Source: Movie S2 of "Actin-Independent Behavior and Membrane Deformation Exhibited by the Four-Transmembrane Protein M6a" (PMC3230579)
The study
The authors over-express M6a, a membrane protein abundant in the nervous system, in cultured cell lines and neurons. They characterise the thin membrane protrusions found on the transfected cells, which they call membrane tubules, and test what shapes them and how they behave.

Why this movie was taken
It is part of the basic description of the tubules in live imaging, with no drug or antibody mentioned for this movie. It films tubular fragments that are detached from cell bodies and lie around M6a-transfected cells in culture medium. The single grey channel is RFP-M6a (M6a tagged with red fluorescent protein at its N-terminus); brighter means more tagged M6a. Nothing else is labelled. Single panel, widefield fluorescence with a CCD camera, one frame every 10 s, 26 frames (about 4 min if all frames are consecutive). No clock or scale bar is visible in the two frames checked. The cell line is not stated for this movie.

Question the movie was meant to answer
How do detached M6a-containing tubular fragments behave over time, in shape and in position?

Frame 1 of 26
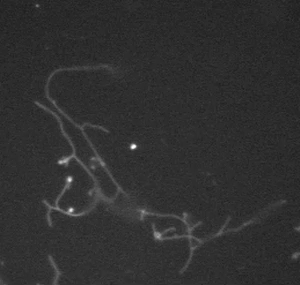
The system is a piece of plasma membrane living apart from its cell: a branched network of thin tubules rich in RFP-M6a, with no cell body in view. M6a crosses the membrane four times and belongs to the proteolipid protein family. In neurons it is linked to filopodium and neurite growth, and over-expressed in cell lines it comes with thin protrusions like these. A bare lipid tube tends to bead or round up into vesicles, because a cylinder costs bending energy, so something must hold this shape. M6a packing in the membrane is one candidate; leftover cytoskeleton inside is another, and this label cannot tell them apart. The movie asks whether fragments without a cell keep their form, and whether they move.

At the start the network is intact. Long tubules of fairly even width carry M6a along their whole length, bend smoothly and fork at mostly three-way junctions with short side branches. Brighter knobs at some tips and along branches probably are swellings or folded membrane. A separate, very bright particle is probably a vesicle or compacted fragment. The blurred central stretch and far ends lie out of focus, so the network probably rises into the medium, only partly held to the substrate. Motion cannot be judged yet.

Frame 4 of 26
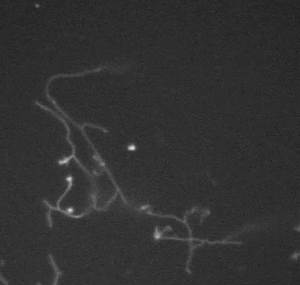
The detached network writhes while keeping its branching plan, so its tubules behave as flexible, semi-stiff threads. Over about 30 s the free arms bend and sweep: the long forked arm at one end swings from reaching outward to lying partly flat and partly out of focus, and the central tubules rise and sink through the focal plane. When they come into focus they show thin cross-links joining the two long tubules, so the earlier blur hid a mesh.

The swings reverse between frames without net travel, which fits thermal buffeting, perhaps with slight medium flow, better than a motor-driven stroke. The knobbed side branches and the neighbouring V-shaped fragment hardly shift, so those parts probably stick to the substrate and tether the rest. No tubule visibly beads or breaks, so whatever holds the shape tolerates strong bending without a cell body. The bright particle now looks two-lobed but is barely displaced, so it is probably a small compact fragment rocking where it is held.

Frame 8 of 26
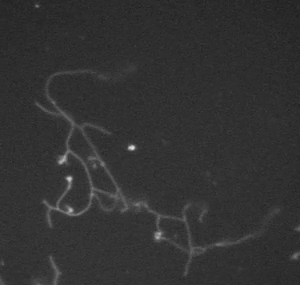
The detached network still flexes about the same anchor points, and its tubules now touch one another. The left-hand long tubule swings against its neighbour within about 20 s and meets it near the side branch by the end. This could be simple crossing, membrane adhesion or fusion, which a single focal plane cannot separate. A short branch on the bright knob, free-tipped until now, reaches the tubule above within 10 s, meets it at a corner and stays there for the rest of the interval. This is probably a new contact between existing tubules.

The stem's short side branch curls into a hook and is straight again 10 s later, as expected of an elastic thread driven by random forces, while the long distal arm swings back outward. The central connection fades in and out, so its gap is not evidence of breakage. No tubule clearly beads or retracts. The bright particle only wobbles and does not drift, so it is probably stuck. By contrast, another tubule shows itself at the edge of the field for a single frame, so some material nearby is loose.

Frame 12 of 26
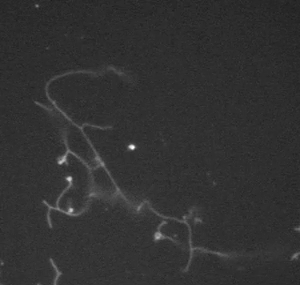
One contact in the detached network lets go, while most of its tubules only keep bending. The branch rising from the bright knob still reaches the tubule above it at the start and 10 s later, then ends short of it, and by the end has curled into a free-tipped hook. The tubule above loses its corner and bows smoothly, so the contact had probably been carrying some tension. Because this branch was free-tipped before it made the contact, release of a weak adhesion is likelier than the snapping of a true junction. Both pieces keep their width and neither retracts, unlike a tube pulled tight by membrane tension.

The central connection comes back as a continuous tubule, supporting the view that its gaps were defocus. The knob's other branch briefly bows across the neighbouring tubule to meet the long arm. By the end, the left-hand tubule blurs where it met the main stem: it has probably lifted out of focus, though separation is possible. The knobs and V-shaped fragment stay put, so the anchored parts still show no net travel.

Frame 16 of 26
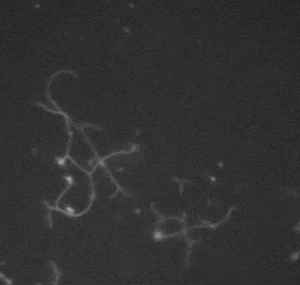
The network's free tubules keep bending about their anchors, then the network probably breaks at several places in the last 10 s. Before that, the branch from the bright knob, free-tipped at first, meets the tubule above again and stays there for at least two frames. This return favours crossing or weak adhesion over a snapped junction. The left-hand tubule again joins the main stem, so it had only lifted out of focus.

In the final step the anchored knobs and V-shaped fragment keep their places, but several free arms become shorter together: the stem's hooked end drops to about half its visible length, the long far arm no longer reaches outward as far, and the link between the stem and the far branches is missing. A small Y-shaped piece and several particles appear at the same moment, as expected if arms were severed; tips pointing out of focus could account for part of the loss. A branch from the knob's arc now stretches across the stem, and the bright particle is gone from where it was held. A pulse of medium flow or another mechanical jolt could have done this, but the arms do not stream in one direction and the movie does not report the cause; the slightly softened knobs suggest the focus shifted too. The surviving tubules remain thin and do not round up.

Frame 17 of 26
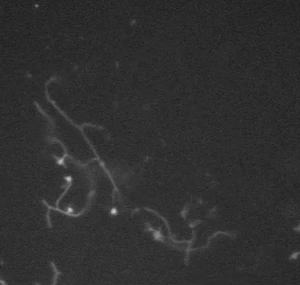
The network's loose tubules keep changing position within a single 10 s step, while their anchored parts hold. The left-hand tubule and the main stem now lie apart where they met, and the stem runs unbroken from its hooked end to its forked end. Each keeps its width, so their junction was probably a crossing or weak adhesion rather than fusion. The left-hand tubule is partly blurred and has probably lifted away in part. The hooked end does not regain its lost length; its tip curls out of focus.

In the far branches, the closed ring opens into an arm arching toward the stem's fork. The ring was therefore probably overlapping tubules, although a released contact is possible. Only a faint short segment lies in the gap, so the old link between stem and far branches stays unrestored, as expected if it broke.

The branch across the stem is no longer visible, with haze where it lay, so it has probably swung out of focus; a short link still joins the knob's arc to the stem. The small Y-shaped piece has moved or defocused. A bright round particle beside the fork may be the one that vanished. The knobs and V-shaped fragment stay put, fitting passive motion around tethers.

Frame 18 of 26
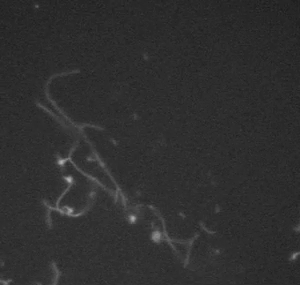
The detached network swaps contacts again within 10 s while its anchored points hold. The knob's branch lets go of the main stem and straightens to reach the stem's fork. It leaves a short stub on the stem, so the old link was probably this side branch overlapping the knob's branch. This supports crossing or weak adhesion over fusion. The knob's other branch now points up toward the stem, and the left-hand tubule again lies against it.

The stem's hooked end opens into a wide arc without thinning, as expected of a flexible, elastic tubule. The bright spot on the lower curved tubule now shows a small loop, so at least this one is probably a curled short tubule rather than a swollen vesicle.

The round particle shifts away from the fork, so it is loose or only softly tethered. The far branches look folded into a triangle and their outer arm is no longer visible; a small curved piece nearby could be part of it or a drifting fragment.

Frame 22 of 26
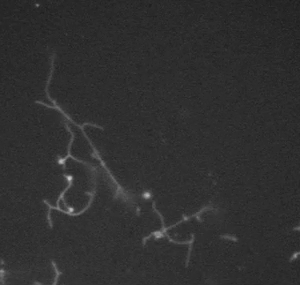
The detached network's free tubules keep swinging while its anchors hold, and the far branches now prove to be separate arms. A long arm bearing small knobs pivots about its bright knob: it points outward, lies along the curved tubule, then swings well clear within the last 10 s. The "folded triangle" was therefore mainly overlap. The curved tubule keeps its forked end and shows a free, sometimes hooked tip.

The near knob's branch touches the stem's fork, then reaches past it toward the curved tubule before blurring, again without lasting fusion. What bridges most of the gap is therefore probably this branch, not the stem's tail. The gap then reopens, so the stem and far branches are probably unconnected. The stem's hooked end straightens and lies largely in focus, yet stays at about half its length before the sudden rearrangement; with the far arms also shorter, this makes real breakage likelier than defocus. The round particle vanishes and returns nearby, as a free or weakly held particle would. Short rods shift and reorient between frames, as expected of freely suspended fragments, some probably pieces of the lost arms. Tubules neither thin nor bead. This fits passive motion of broken but otherwise stable tubules.

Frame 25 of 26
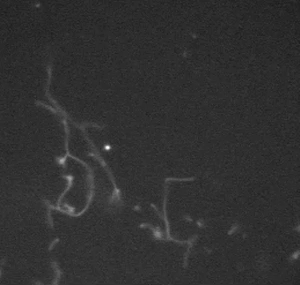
The detached network keeps fluctuating without further remodelling, and its parts now separate into a tethered mesh and freely moving debris. The knob's branch and the lower curved tubule come into focus as one smooth arc of fairly even width, so they are probably a single continuous tubule whose middle had been defocused. The arc's side branch lies along the stem and projects beyond its end, then a gap opens with a stub left on the stem, again fitting a weak contact. The left-hand tubule swings away and returns to the stem within about 30 s.

The long far arm pivots upright about its base and ends in a sharp right angle. This is either a side branch turned sideways at its junction or an unusually tight bend, since these tubules mostly curve smoothly.

If it is the same particle throughout, the round body moves progressively along the stem, defocusing and sharpening as it goes, so it is probably free in the medium. Short rods also tumble. The hooked end stays as short as before. Thin shape persists while position follows passive forces.

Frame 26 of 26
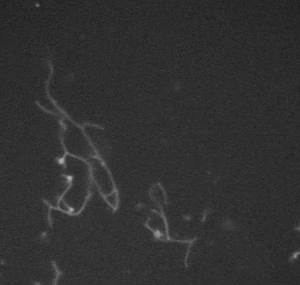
The detached network ends the movie still flexing and swapping contacts, with its tubules thin and its anchors in place. The stem's fork, which ended in a blur, now comes into focus as a tail and a short prong, and both touch a tubule that leaves the knob's arc. The two tubules meet at a sharp point and the prong forms a cross-link between them. The tubule from the arc is probably the same side branch that earlier reached across the stem and past its fork, so this ladder is most likely another overlap or weak contact rather than one tubule doubling back. A single focal plane cannot exclude a real junction. The arc is blurred where the branch leaves it but still runs on to the lower curved tubule.

The far arm swaps its right angle for a closed or nearly closed loop within 10 s, so it can bend tightly without visibly breaking. The round particle disappears, fitting free drift out of focus.

Overall, fragments keep their thin tubular form for about 4 min without a cell body, although several arms abruptly and lastingly lost length part-way through. Their position and contacts change, probably passively. What stiffens them, M6a packing or residual cytoskeleton, this movie alone leaves open.

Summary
Detached membrane tubules rich in RFP-M6a persist without a cell body as thin, branched, flexible threads, held at a few points and loose elsewhere. The movie covers about 250 s, if all frames are consecutive. From 0 to 140 s the free arms bend, sweep and rise or sink through focus, while the bright knobs, part of the main stem and some tubule ends keep their places. Contacts between tubules form and release, sometimes within 10 s. Between 140 and 150 s several free arms shorten together, the connection between stem and far branches is lost, a compact particle leaves its place and small fragments appear. The network probably broke at several places, perhaps through a mechanical jolt or flow; the cause is not reported. From 160 to 250 s the stem's hooked arm stays at about half its earlier length or less, and the surviving arms keep pivoting, folding and straightening about the same anchors while loose pieces drift and tumble. Apart from that one abrupt loss, tubules do not visibly bead, round up or progressively shorten.

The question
The movie answers the question partly. Detached fragments keep a thin, branched form while bending strongly: compare frames 1, 8, 17, 22 and 26. They are not indestructible: compare arm lengths in frames 15 and 22. Their position depends on attachment. Knobs and other held points stay in place throughout, free arms swing around them, and loose pieces shift or disappear between frames (16 to 18, 22, 25 to 26). Reversals without a repeating stroke suggest thermal motion plus flow rather than self-propulsion, but this is inference. One focal plane and 10 s sampling leave the exact breakage, true length and fast movement uncertain, and without a control this movie cannot show that M6a causes the stability.

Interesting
1. The tubules hold on at discrete points. Knobs stay fixed, but so do the left-hand tubule's outer tip and the lower tubule's fork, which are not especially bright. This could mean patchy adhesion, not only at M6a-rich knobs. Fixed position is clear; adhesion is likely. Interference reflection or TIRF imaging on adhesive and passivated glass would test it.

2. Tubules touch and separate without evident lasting fusion (frames 5 to 12, 16 to 21, 23 to 26). Weak M6a-mediated adhesion is possible, but simple crossing explains much of it. Confidence is low. Fast volume imaging, photobleaching across contacts, and mixing fragments carrying two M6a colours would distinguish crossing, adhesion and fusion.

3. Tubules recover from hooks and wide bends without beading, suggesting an elastic support. In the study's companion movies, the main RFP-M6a tubules stay thin under latrunculin B, which argues against a need for actin filaments, although some thinner pieces fade or fragment; antibody 1B4 instead makes flexible tubules draw up into bright compact bodies within about 50 s. This favours M6a organisation in the membrane, though antibody cross-linking could act indirectly and microtubules are not tested there. Confidence is moderate. Persistence length with tubulin label, and tubules carrying another membrane protein, would test it.

4. Severed arms remain thin rather than collapsing (frames 16 to 26). If they were cut, their ends probably reseal and a tubule needs neither great length nor a continuous network to keep its form. Confidence is low because the cut was not seen; laser severing with fast imaging would test it.

